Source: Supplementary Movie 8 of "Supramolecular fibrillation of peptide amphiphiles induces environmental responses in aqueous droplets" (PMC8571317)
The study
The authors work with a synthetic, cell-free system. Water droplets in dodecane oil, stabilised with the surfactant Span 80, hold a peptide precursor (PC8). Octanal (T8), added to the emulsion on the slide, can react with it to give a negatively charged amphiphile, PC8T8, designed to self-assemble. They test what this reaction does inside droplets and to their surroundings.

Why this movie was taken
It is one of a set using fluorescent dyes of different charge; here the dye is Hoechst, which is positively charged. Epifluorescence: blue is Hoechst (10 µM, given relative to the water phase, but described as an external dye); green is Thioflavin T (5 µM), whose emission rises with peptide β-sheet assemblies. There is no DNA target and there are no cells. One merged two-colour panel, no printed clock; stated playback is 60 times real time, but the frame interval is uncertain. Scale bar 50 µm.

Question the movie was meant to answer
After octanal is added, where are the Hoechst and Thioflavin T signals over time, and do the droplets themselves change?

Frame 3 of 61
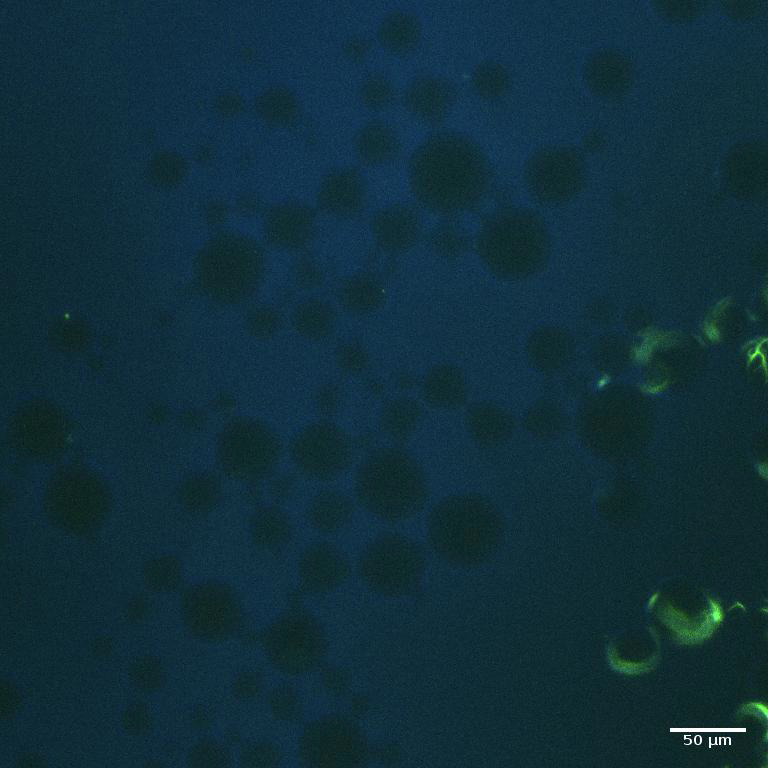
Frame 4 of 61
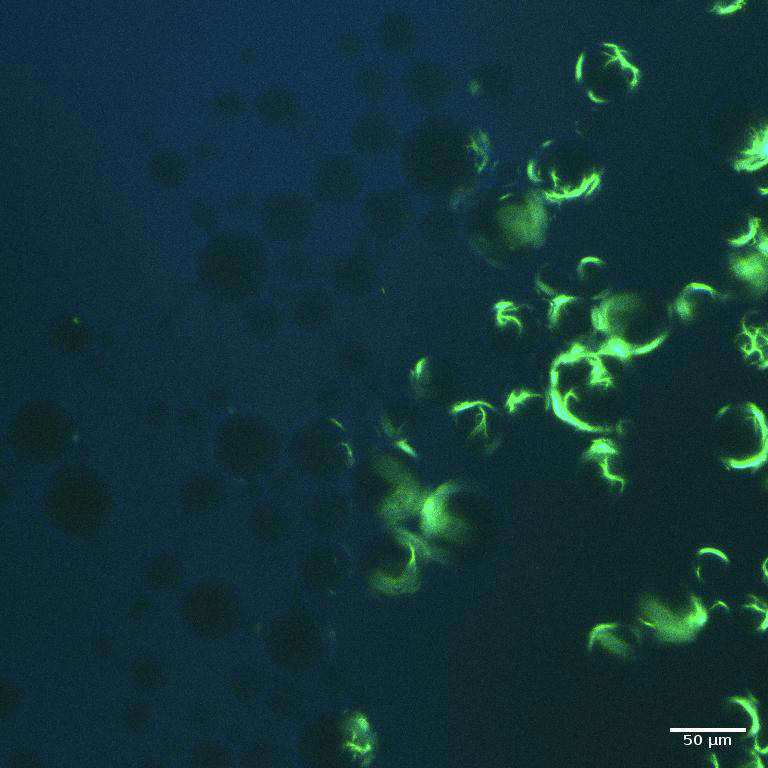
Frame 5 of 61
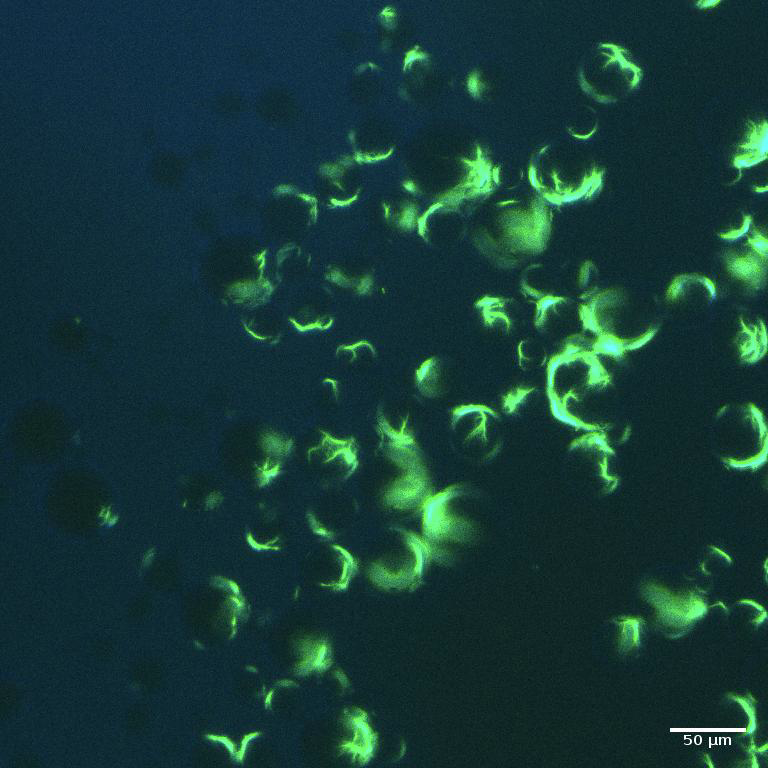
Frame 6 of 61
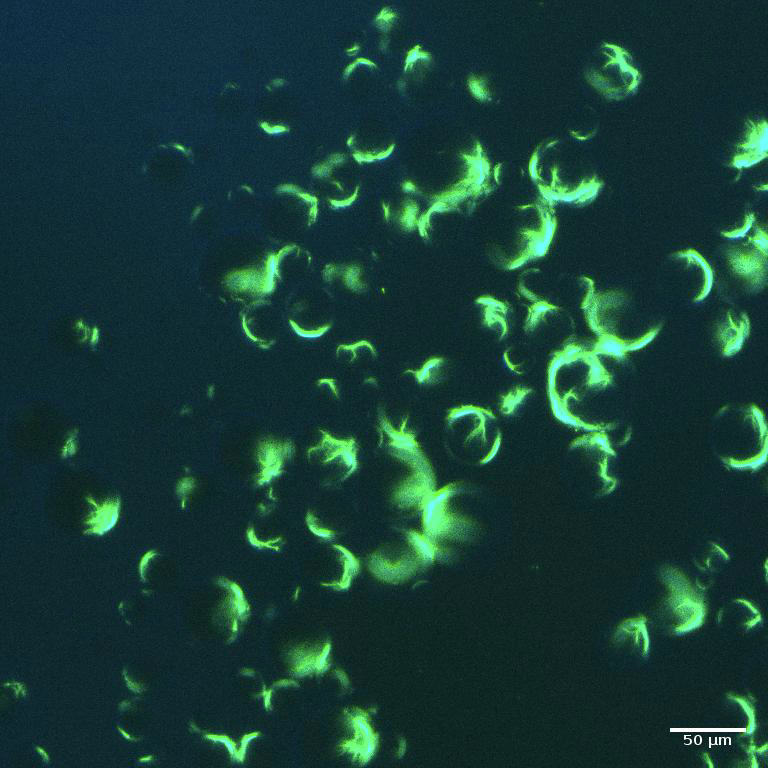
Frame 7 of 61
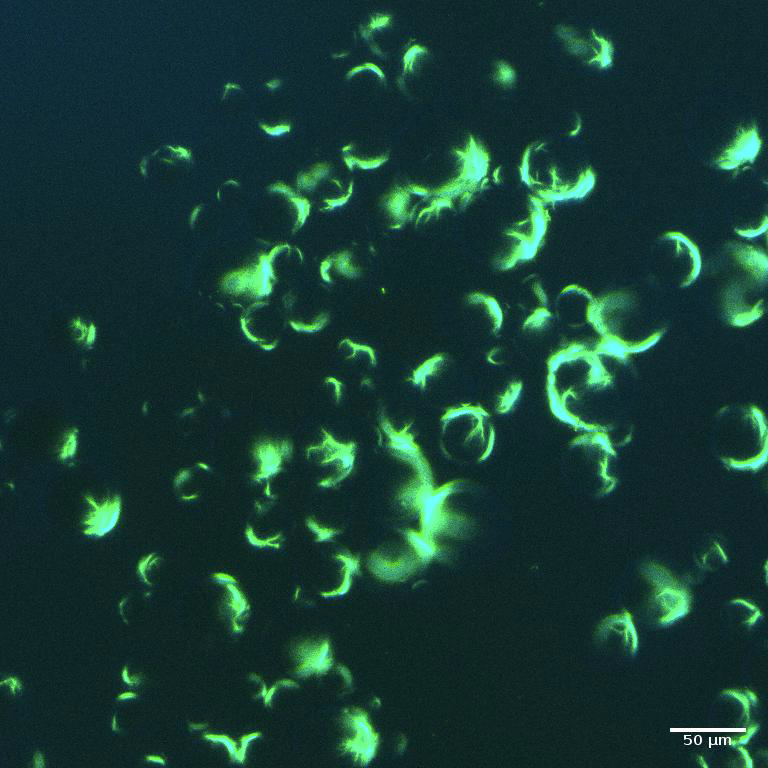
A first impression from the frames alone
Oil loses Hoechst signal with the front, before most of the fibre gain. Seen: oil dims abruptly as the front passes (frames 3-6), including around droplets not yet showing fibres. Hoechst on assemblies at steady Thioflavin T keeps climbing well after that, roughly to frame 21. Simple one-step transfer from oil to fibre would make loss and gain coincide. Inference: two processes may be superposed. Octanal could first dilute, quench or re-partition the dye, or Hoechst could first enter the water, where it is dim. Slower loading or tightening of fibres would then brighten it. This matters because the oil drop alone would overstate capture by PC8T8.

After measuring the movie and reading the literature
Oil dye glow drops just before fibres load
As octanal reaches the droplets, the blue dye glow in the surrounding oil drops by about 40% within about two minutes, often starting half a minute before fibres are visible, but whether this comes before most of the glow gained by the fibres depends on how the curves are measured, and its cause was not tested.

Octanal arriving through the oil makes a precursor in the droplets form anionic fibres that take up cationic dye. The authors measure uptake as the fall in dye emission from the oil, 56% for Hoechst. The first reader noticed that the oil dims before fibres gain, and asked whether the fall is all capture. The deciding control, dye plus octanal without PC8, does not exist among the movies, so cause is untested.

What is seen: aligned on local fibre onset, oil loses about 40% within three to four 30 s frames, pauses, then declines slowly. In 32-35 of 45 tiles over a tenth of the loss precedes visible fibres by a frame; the pause is in 36-37 of 45. Hoechst on assemblies climbs until about frame 27, long after Thioflavin T peaks at frame 8.

Whether loss precedes most of the gain is not settled. Half-gain follows half-loss by a median of 0.4-1.0 frame uncorrected and 1.0-1.5 frames with 10% colour bleed. Loss is first in 20-32 of about 45 tiles, gain first in 0-17, according to window and correction. Part of the impression of a long lag comes from fading Thioflavin T, which raises the colour ratio.

In 0 of 3 rhodamine uptake movies does loss clearly lead; in 6b it matches gain, and in 6a and 7b it matches or follows it. Without dye, oil does not dim. TAMRA oil dims slightly near reacting droplets. The Hoechst pattern rests on one movie.

I favour capture fed by diffusion through the oil: with the observed front speed and an assumed diffusion constant the halo should be 25-125 um, as in frame 3, and diffusion would make oil brightness independent of nearby fibres, as measured. This is inference.

A direct action of octanal on Hoechst stays open. The early dimming, narrow step size and pause, absent with rhodamines, favour it, and Hoechst emission is environment-dependent. The signal budget does not close either: oil loses about 43 levels, fibres regain 13. But one Rhodamine 6G movie has an equally poor budget, and clipping, depth and bleaching prevent calibration.

The paper shows only before and after values. The nearest other paper I opened, on two-step dye transfer in oil-in-water emulsions, has no reaction or fibres. What is left as new is modest: a time course warning that oil loss need not equal uptake. The movie does not require two processes.

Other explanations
1. Octanal directly changes Hoechst brightness or partition in oil, on top of capture (about 30%). For: narrow step size (IQR 38-44%), no dependence on fibre density, dimming before visible fibres in 32-35 of 45 tiles, pause in 36-37 of 45, not seen with rhodamines. Hoechst yield depends strongly on environment (20-fold rise from neutral pH to 4.5 for Hoechst 33258 in water). Against: a diffusive sink also gives a graded halo and even oil; no-dye oil is unchanged but holds no Hoechst, so it does not test this. Missing test: dye plus octanal without PC8.
2. Invisible early nanofibres capture dye before ThT-bright bundles (about 20%, overlaps with the best explanation). For: the paper shows nanofibres by STEM at 30 s (Supplementary Fig. 12 caption; text). Against: no blue gain detected in tiles before onset.
3. Hoechst first enters water, where it is dim (under 10%). Two droplets checked ahead of the front stay near 50 units; one rose to 56 in frame 7, when fibres were already on it. Dim dye would not be seen.
4. General dilution or optical effect of octanal (under 10%). No-dye oil does not dim; TAMRA oil falls slightly near reacting droplets, 5% in the paper.
5. Bleaching: cannot make a travelling step; probably contributes late.
6. Brightening of already bound dye: not separable from loading.

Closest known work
PMC8571317 (source, opened): same oil drop used as the uptake measure, endpoints only. Nearest other paper opened: PMC10061922 (passages): dye passes from continuous phase into emulsion droplets in two time scales, limited by interface or diffusion; differs in being oil-in-water, BODIPY, no reaction or fibres, and a second step of exchange between droplets. PMC4246133 (passages): Hoechst 33258 yield varies strongly with pH and it bleaches; no emulsions. PMC6778136 (abstract only): small-molecule transfer between water-in-oil droplets. Left as new: the time and distance course of Hoechst loss from oil in this one movie, and its step-then-pause shape.

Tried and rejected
Oil half-loss (to plateau) against fibre half-gain (to maximum) gave a 2.1-frame lag; rejected because the end points differ. My earlier summary of 'one frame or less' came from median curves; per-tile counts show a wide spread (IQR about -0.9 to +3.2 frames without and with the 10% correction), so I narrowed it. A 25% ThT-to-blue correction gave a clear lag but is larger than the frame-12 ghost allows. Oil green dimming as ThT loss: matches display bleed. Local fibre density as predictor of oil loss: none at plateau; later positive rho (0.2-0.4) is in the direction of glare. First tile script failed on an undefined name. Searches found no matching time course.

